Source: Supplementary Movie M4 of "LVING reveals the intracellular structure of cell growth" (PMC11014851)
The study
The authors use label-free quantitative phase imaging, which measures dry mass, and track small volumes of material inside living cells to map where mass is gained or lost (LVING). They apply it to the cell cycle, drug treatment and starvation.

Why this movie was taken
The text cites M4 for RPE cells deprived of nutrients in Earle's balanced salt solution (EBSS), a treatment used to induce autophagy. Left: apparently a grey phase (dry mass) image overlaid with the growth map; the colour bar runs from -5 to 5 x10^-4 (units not printed), red for mass gain, blue for loss. The dashed red outline is probably the segmented nucleus. Right: fluorescence, not labelled; it may be the FUCCI cell cycle marker these RPE cells carry (red G1, yellow S, green G2), but the paper also uses an LC3/lysosome marker in starvation experiments, so this is unsure. Clock 0 to 18 hr, apparently about one image per hour. Scale bar 10 µm.

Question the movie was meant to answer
How are mass gain and loss distributed inside a starved RPE cell, and does this change over time?

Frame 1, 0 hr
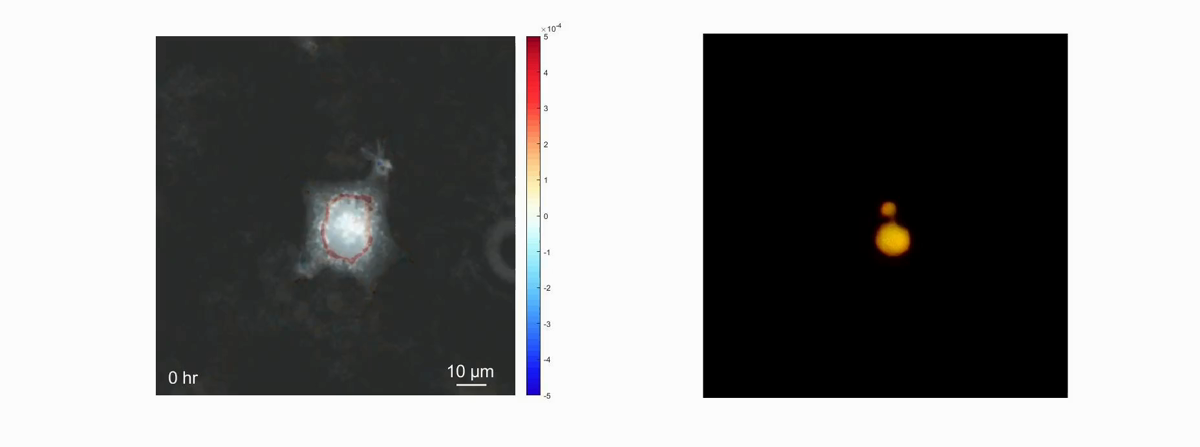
This is a single human retinal pigment epithelial cell, and the experiment asks where it gains or loses dry mass when its nutrients are withdrawn. In fed cells, ribosomes build protein from imported amino acids while proteasomes and autophagy break it down. EBSS supplies salts and glucose but no amino acids or serum. In other cells this lowers mTORC1 activity, slowing translation and releasing autophagy, so lysosomes recycle cytoplasm.

At the start the cell is still attached, with a thin, angular margin and one narrow process ending in a dense, branched tip, probably an adhesion left as the edge retracted. Mass is concentrated in and over the nucleus, with the densest clumps at its centre, possibly nucleoli. The growth map is already uneven: a ring of gain about 20 µm across runs through the perinuclear cytoplasm, which probably holds ER, Golgi and lysosomes, and encloses weak, diffuse loss over the nucleus. Organelles gathering, or material moving out of a thinning nuclear region, could make this pattern as well as local synthesis and breakdown. A stronger speck of loss marks the process tip.

The fluorescence forms one large body, about 12 µm wide, and one small body joined by a thin bridge, both inside this ring. Their smooth, nuclear shape suits FUCCI better than LC3 or lysosome puncta. Two signals overlap in both bodies; in RPE FUCCI cells, Cdt1 and geminin reporters coexist at the G1-to-S transition (PMC9005622). The small body could be a nuclear lobe or micronucleus.

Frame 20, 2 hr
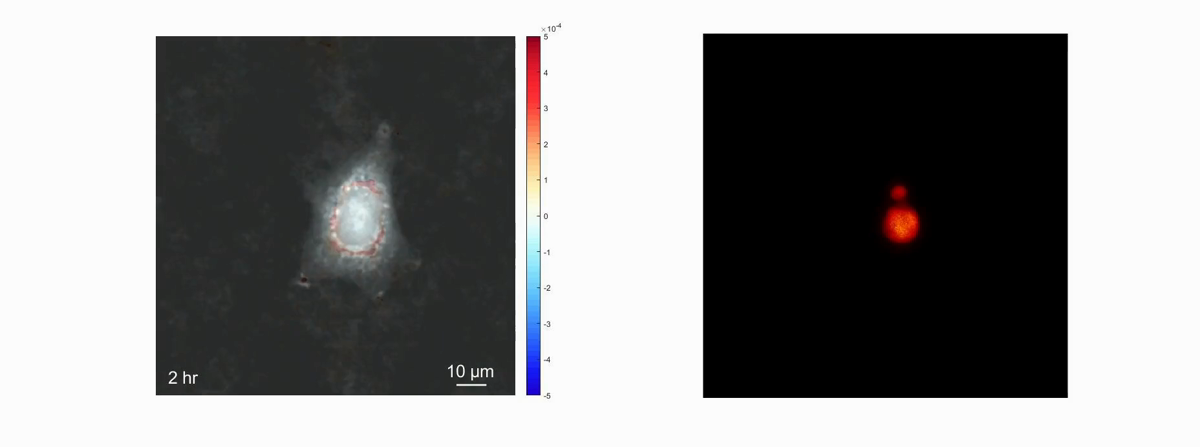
The cell is still remodelling its shape rather than visibly shrinking from starvation. It elongates as thin cytoplasm advances along the narrow process, broadening its base, while a short protrusion at the opposite end appears by 1 hr and then gives way to a wider margin. This suggests actin-driven spreading between adhesions, so the process was more likely a persisting attachment than simply a retraction remnant. The dense nuclear centre becomes less concentrated, probably because the cell flattens as it spreads; that redistributes mass without requiring its loss. The perinuclear ring of gain persists, still enclosing loss over the nucleus, which is about half as strong as at the start. Flattening of the central region could contribute to both, so the pattern need not be local breakdown.

Both fluorescent bodies move with the nucleus. Their second, geminin-like signal falls to about a fifth of its displayed level in the large body and vanishes from the small one, while the G1-type signal stays. The two therefore do not act as one intensity-coded reporter. If it is FUCCI, the cell is probably stepping back from the G1/S boundary as APC/C-Cdh1 destroys geminin reporter. Other work indicates that stressed cells can retreat to quiescence until APC/C-Cdh1 is switched off (PMC5983510). Bleaching or a change in display scaling remains possible.

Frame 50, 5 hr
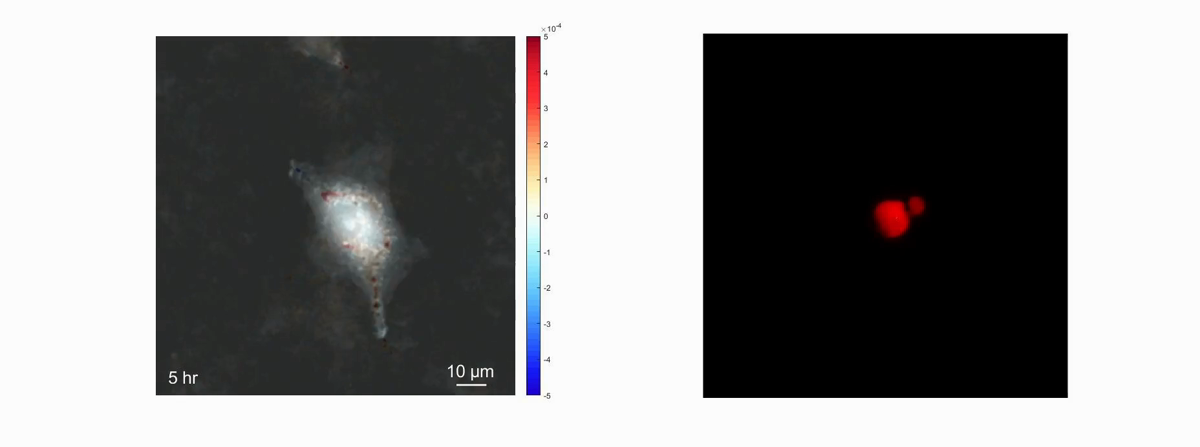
The cell reverses its polarity, still changing shape without obvious shrinkage. The old process stretches further by 3 hr, then withdraws to a faint thin veil as a narrow process grows from the opposite end; a second tip is prominent beside the old one by 5 hr. Probably the old adhesion disassembled while actin and microtubules built the new arm. The bodies stay paired as the small one swings around the large one, fitting a rotating nucleus with a lobe or attached micronucleus.

The new process carries a beaded row of gain signal, with loss at the second tip. At 3 hr a streak of gain already lies just outside the cell, where the arm arrives by 4-5 hr, so at least this gain reports cytoplasm flowing in rather than net synthesis. Volume tracking is also less reliable at cell edges (PMC9005622). The perinuclear ring breaks into an arc on one side of the nucleus and a broader patch on the other that runs into this row, while weak loss continues over the nucleus between them. Such reshaping along with the cytoplasm fits organelle redistribution.

The geminin-like signal is gone by 3 hr and stays absent, leaving only the G1-type signal.

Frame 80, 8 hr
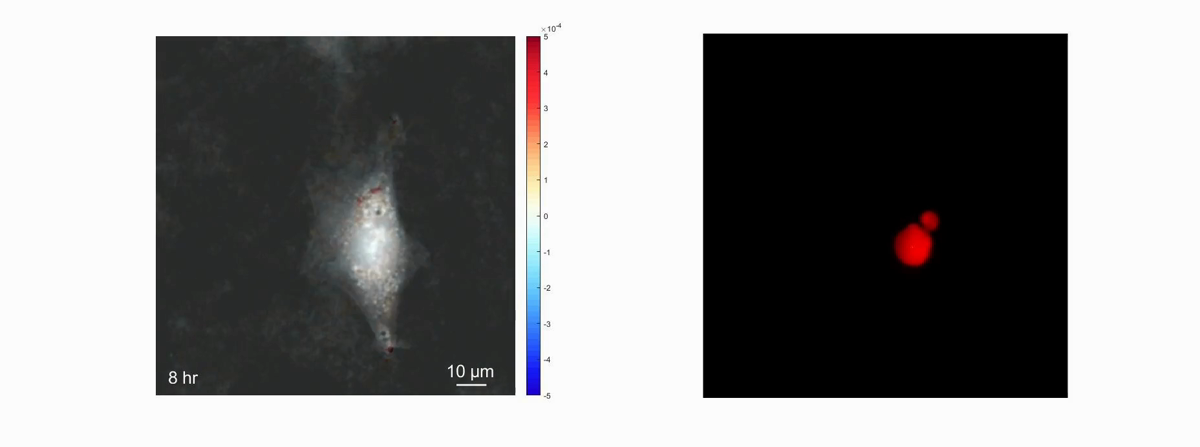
The cell swaps protrusions again and hauls its nucleus along. By 6 hr it is broadly star-shaped with several competing corners; by 7 hr one has become a long arm opposite the process that grew out by 5 hr, and by 8 hr that new arm has faded to a thin remnant. The nucleus shifts about 10 µm toward the persisting process, mostly after 6 hr, and that process thickens at its base. Probably actomyosin pulls on its anchored tip while weaker adhesions release.

Gain flanks the nucleus on two sides at 6 hr, with weak loss over the nucleus between them. By 8 hr the strongest gain is a small arc on the trailing side, beyond both fluorescent bodies and therefore in cytoplasm, and the nuclear loss has roughly halved. In other cells starved of amino acids, lysosomes gather near the nucleus within hours (PMC12849086), so local organelle crowding could produce the gain without net synthesis.

The larger body bulges toward its small partner, strengthening the lobe or tethered-micronucleus reading. Only the G1-type signal is present, as expected if the cell waits in G1; its peak brightness looks constant, but the display may be rescaled for each image.

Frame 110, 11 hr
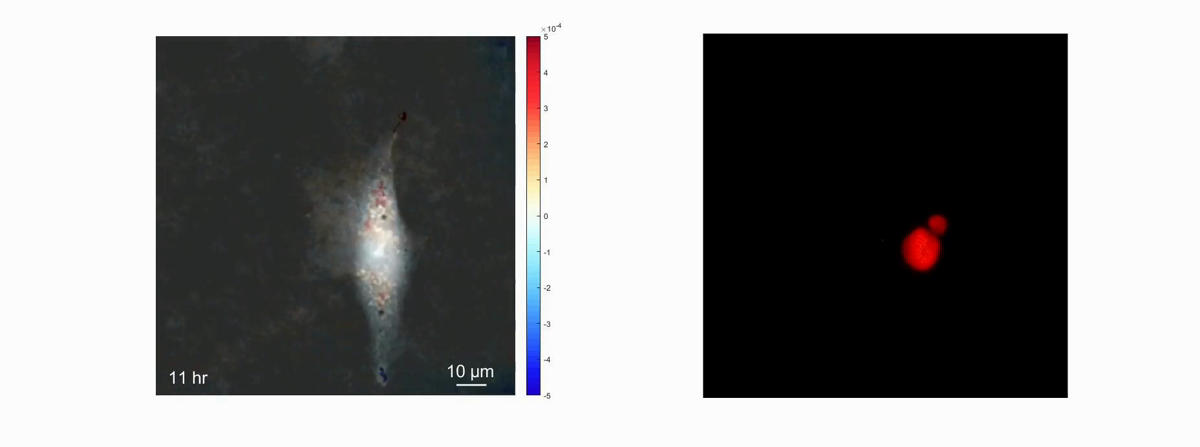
The cell settles into a bipolar spindle of about 85 µm from tip to tip, its nucleus held near the middle. Short side corners appear at 9 hr and withdraw, leaving a thin veil on one flank. The arm that had thinned to a remnant refills along the same line, so its adhesion probably never released, contrary to my 8 hr reading. Actomyosin tension between two anchored ends would explain the stalled nucleus.

Gain now sits in clusters at both nuclear poles; the second cluster builds from 9 hr. The nuclear loss that had persisted since the start fades to near neutral by 9 hr and is patchy by 11 hr. Instead, weak loss spreads along the persisting process at 10 hr and is strong at its tip by 11 hr, while the opposite tip shows gain reaching ahead of the visible cell. Cytoplasm or organelles moving from that process toward the poles would fit, but the map cannot separate transport from local synthesis and breakdown, and by 11 hr background drift near the field edge blurs the loss.

The fluorescent bodies stay paired, but fine grains multiply in the larger one at 10-11 hr. They probably mark the geminin-like signal just returning to the lowest displayed level, since similar grains accompanied its loss at 2 hr; reporter aggregates or overlying lysosomes are less likely.

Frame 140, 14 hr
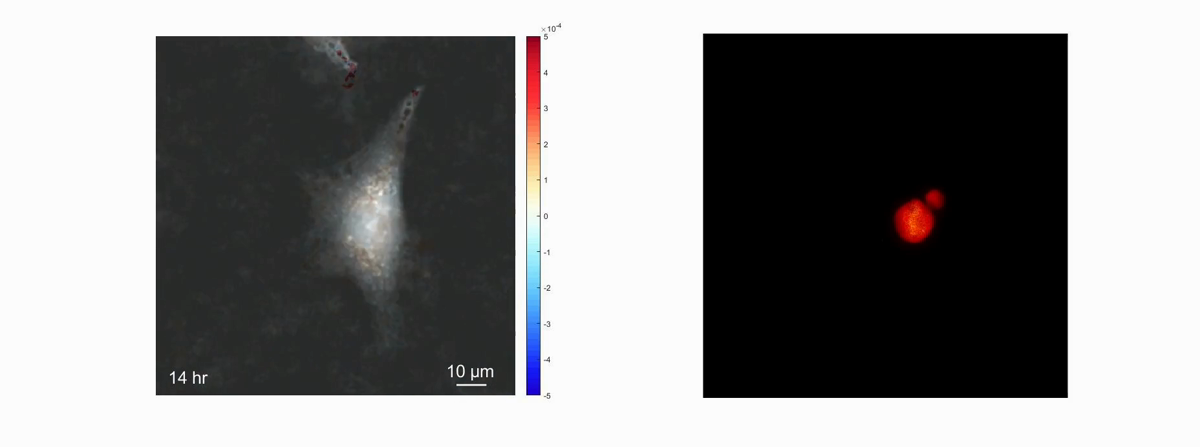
The cell gives up its bipolar hold and moves toward its more strongly anchored arm. That arm broadens while the opposite process fades to a thin veil by 13-14 hr, flank corners reopen, and the nucleus advances about 9 µm, almost all after 12 hr. Probably the trailing adhesion weakened, so actomyosin tension no longer balanced across the nucleus.

The polar gain clusters peak at 12 hr and then weaken sharply, but faint gain stays at the same two poles and travels with the nucleus. That fits a stable perinuclear organelle zone whose rate of gain falls better than organelles scattering through the cytoplasm. The leading arm now carries gain specks, and at 12 hr one lay ahead of its tip, where the tip arrived by 14 hr; a neighbouring cell extending toward it shows the same. Moving edges alone may generate this signal.

The larger fluorescent body regains the geminin-like signal in a central, grainy patch; its partner does not. If FUCCI, geminin reporter is accumulating again, unexpectedly, because removing amino acids halts cycling in other RPE cells (PMC10359942). The partner may import poorly or be too dim to display it. Nuclear area does not shrink, so compaction is a poor explanation.

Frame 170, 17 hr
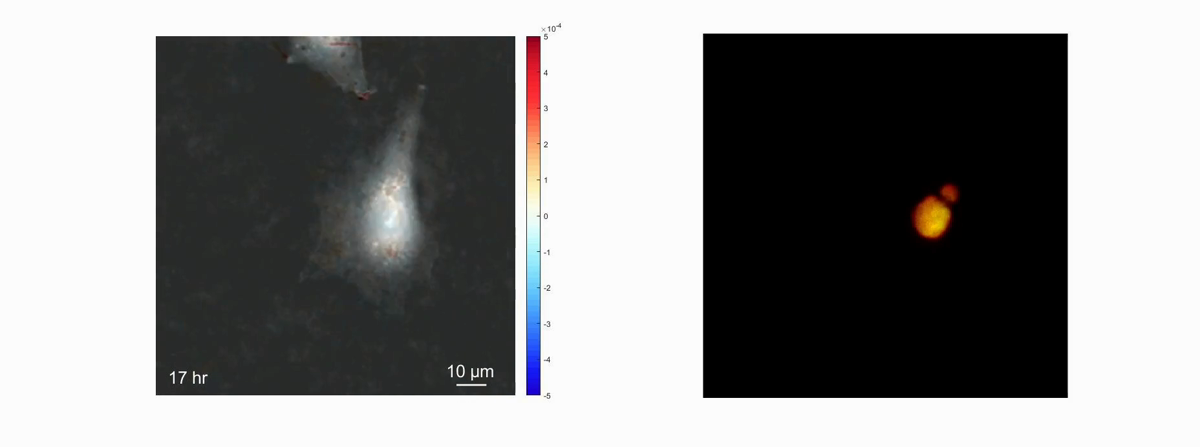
The cell lets go of its trailing process and gathers around the nucleus, becoming a teardrop still held by its anchored arm. That process persists at 15 hr and is gone by 16 hr, while a thin, ragged veil spreads around the nuclear end. Probably the rear adhesion released and actin-driven spreading resumed, making the arm a possible new tail. The region around the nucleus looks narrower and denser, which recoil of cytoplasm can explain without growth.

Gain strengthens at the rear nuclear pole by 15 hr and at both by 16 hr, then weakens, so the polar zones wax and wane in place; organelle clustering remains plausible. Weak loss reappears over the nucleus between them by 17 hr. Gain specks ahead of the advancing neighbour's visible tip at 15 hr support an edge-motion artefact there.

The large fluorescent body regains the geminin-like signal steadily, its partner only slightly and later. The fluorescent area stays the same, so the nucleus is not compacting, and parts with equally strong G1-type signal now carry far more of the second one than at 14 hr. That favours a real return of geminin reporter, if this is FUCCI, toward a renewed G1-to-S transition; S phase itself is not shown, because the Cdt1 reporter has not gone.

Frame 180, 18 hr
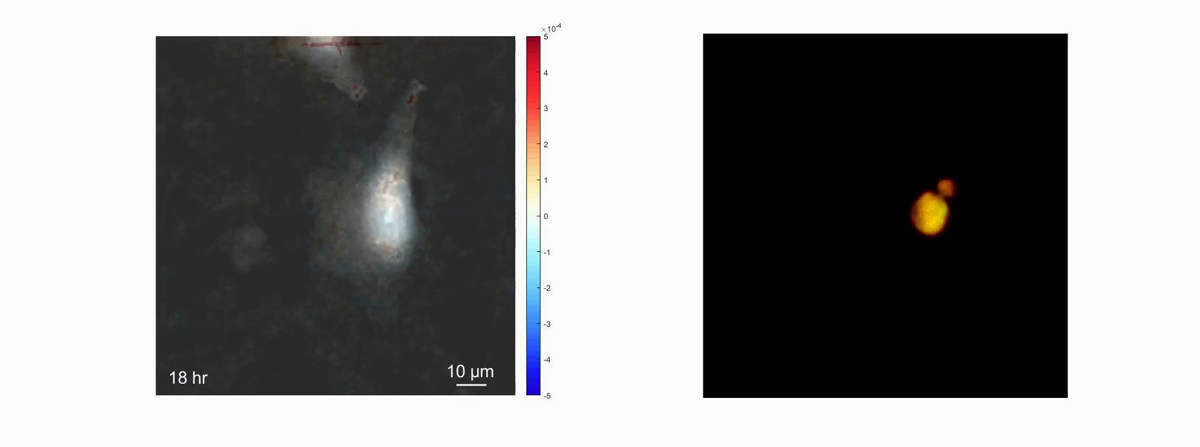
The cell keeps its teardrop shape and stays held by the anchored arm, whose tip spreads into a small fan without clearly advancing while the shaft behind thins. Actin is probably renewing the adhesion there, so the possible tail I proposed could instead be an active front. The ragged rear veil loses its pointed corners and the flank veil becomes smoother and broader, suggesting that spreading has shifted sideways. The nucleus barely moves.

Gain remains weakly at both nuclear poles, more diffuse at the rear, and appears just behind the fanning tip, where edge motion could generate it. Weak loss again covers part of the nucleus and the cytoplasm beside it. Across 18 hours, gain stays mostly perinuclear, changing from a ring to two poles; loss lies over the nucleus for the first 8 hours, largely fades and returns faintly. Loss in that place does not mark autophagy, which works in the cytoplasm, and the map alone does not show total mass.

The geminin-like signal is now spread through the large body and has also risen in its partner. The shared rise weakens my poor-import idea; the partner may simply lag or be dimmer. Under FUCCI both reporters now coexist as at 0 hr, so the cell is probably back near the G1/S boundary.

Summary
Cell mass changes as synthesis and uptake exceed or fall short of breakdown and export, while transport moves mass around inside the cell. EBSS removes amino acids and serum, which in other cells slows translation and releases autophagy. This RPE cell stays attached and motile for 18 hours. It starts compact with one process (0 hr), grows a second arm from the opposite end (5 hr), and shifts its nucleus about 10 µm toward that second arm (6-8 hr). It then holds an 85 µm bipolar spindle with gain at both nuclear poles (11 hr), moves back toward the first side as that gain weakens (12-14 hr), releases its rear process by 16 hr and ends as a teardrop (18 hr). Actomyosin tension between adhesions of changing strength probably drives this cycle. Two paired fluorescent bodies carry two signals: a G1-type one throughout, and a geminin-like one that disappears by 3 hr, is absent to about 9 hr, then returns. Their smooth, nuclear shape fits FUCCI better than LC3 puncta, but the label is unconfirmed.

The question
Partly answered. Mass change is uneven and changes with time. Gain is mainly perinuclear: a nearly closed ring at 0-2 hr, broken by 3-5 hr, then two polar zones that are strongest around 12 hr and wax and wane to 18 hr. Weak, diffuse loss covers the nucleus inside this gain for the first 8 hours, strongest at 0 hr, fades by 9 hr and returns faintly by 17-18 hr. Loss also spreads along one process at 10 hr and marks some tips. Gain near moving tips, sometimes ahead of the visible edge (3, 12 hr), reports arriving cytoplasm or tracking error. Another of the study's movies, whose feeding state I could not establish, also shows perinuclear gain and weak nuclear loss, so this pattern may not be specific to starvation. The movie cannot separate synthesis and breakdown from transport or flattening, gives no total mass curve and has no matched fed control. Autophagic loss could therefore be diffuse, balanced or too weak to see.

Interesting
First, perinuclear gain encloses nuclear loss, then becomes two poles. Lysosomes or autophagosomes may gather around the nucleus, as lysosomes do in other starved cells (PMC12849086), while material leaves the nuclear region or the nucleus flattens. I have low to moderate confidence. LysoTracker or LC3 imaging alongside LVING, with nocodazole or bafilomycin and a fed control, would test this.

Second, the main fluorescent body keeps a smaller partner that moves with it throughout, suggesting a nuclear lobe or attached micronucleus. I am fairly confident they are linked, but not of their nature. DNA and lamin staining with confocal sections, plus a cGAS or importin marker, would distinguish them.

Third, the geminin-like signal is lost and regained with no visible division. The two signals change independently and nuclear area does not shrink as the second returns, so one reporter tracking compaction does not explain it. If FUCCI, starvation may have reactivated APC/C-Cdh1 before commitment, sending the cell back into G1, as stress can do until APC/C-Cdh1 is switched off (PMC5983510), before it approached S phase again despite starvation. That return is surprising, because amino acid removal halts cycling in other RPE cells (PMC10359942). My confidence is moderate for the signal change and low for its cause. Raw separate channels, to exclude display scaling, with EdU labelling and a CDK2 activity reporter would decide.

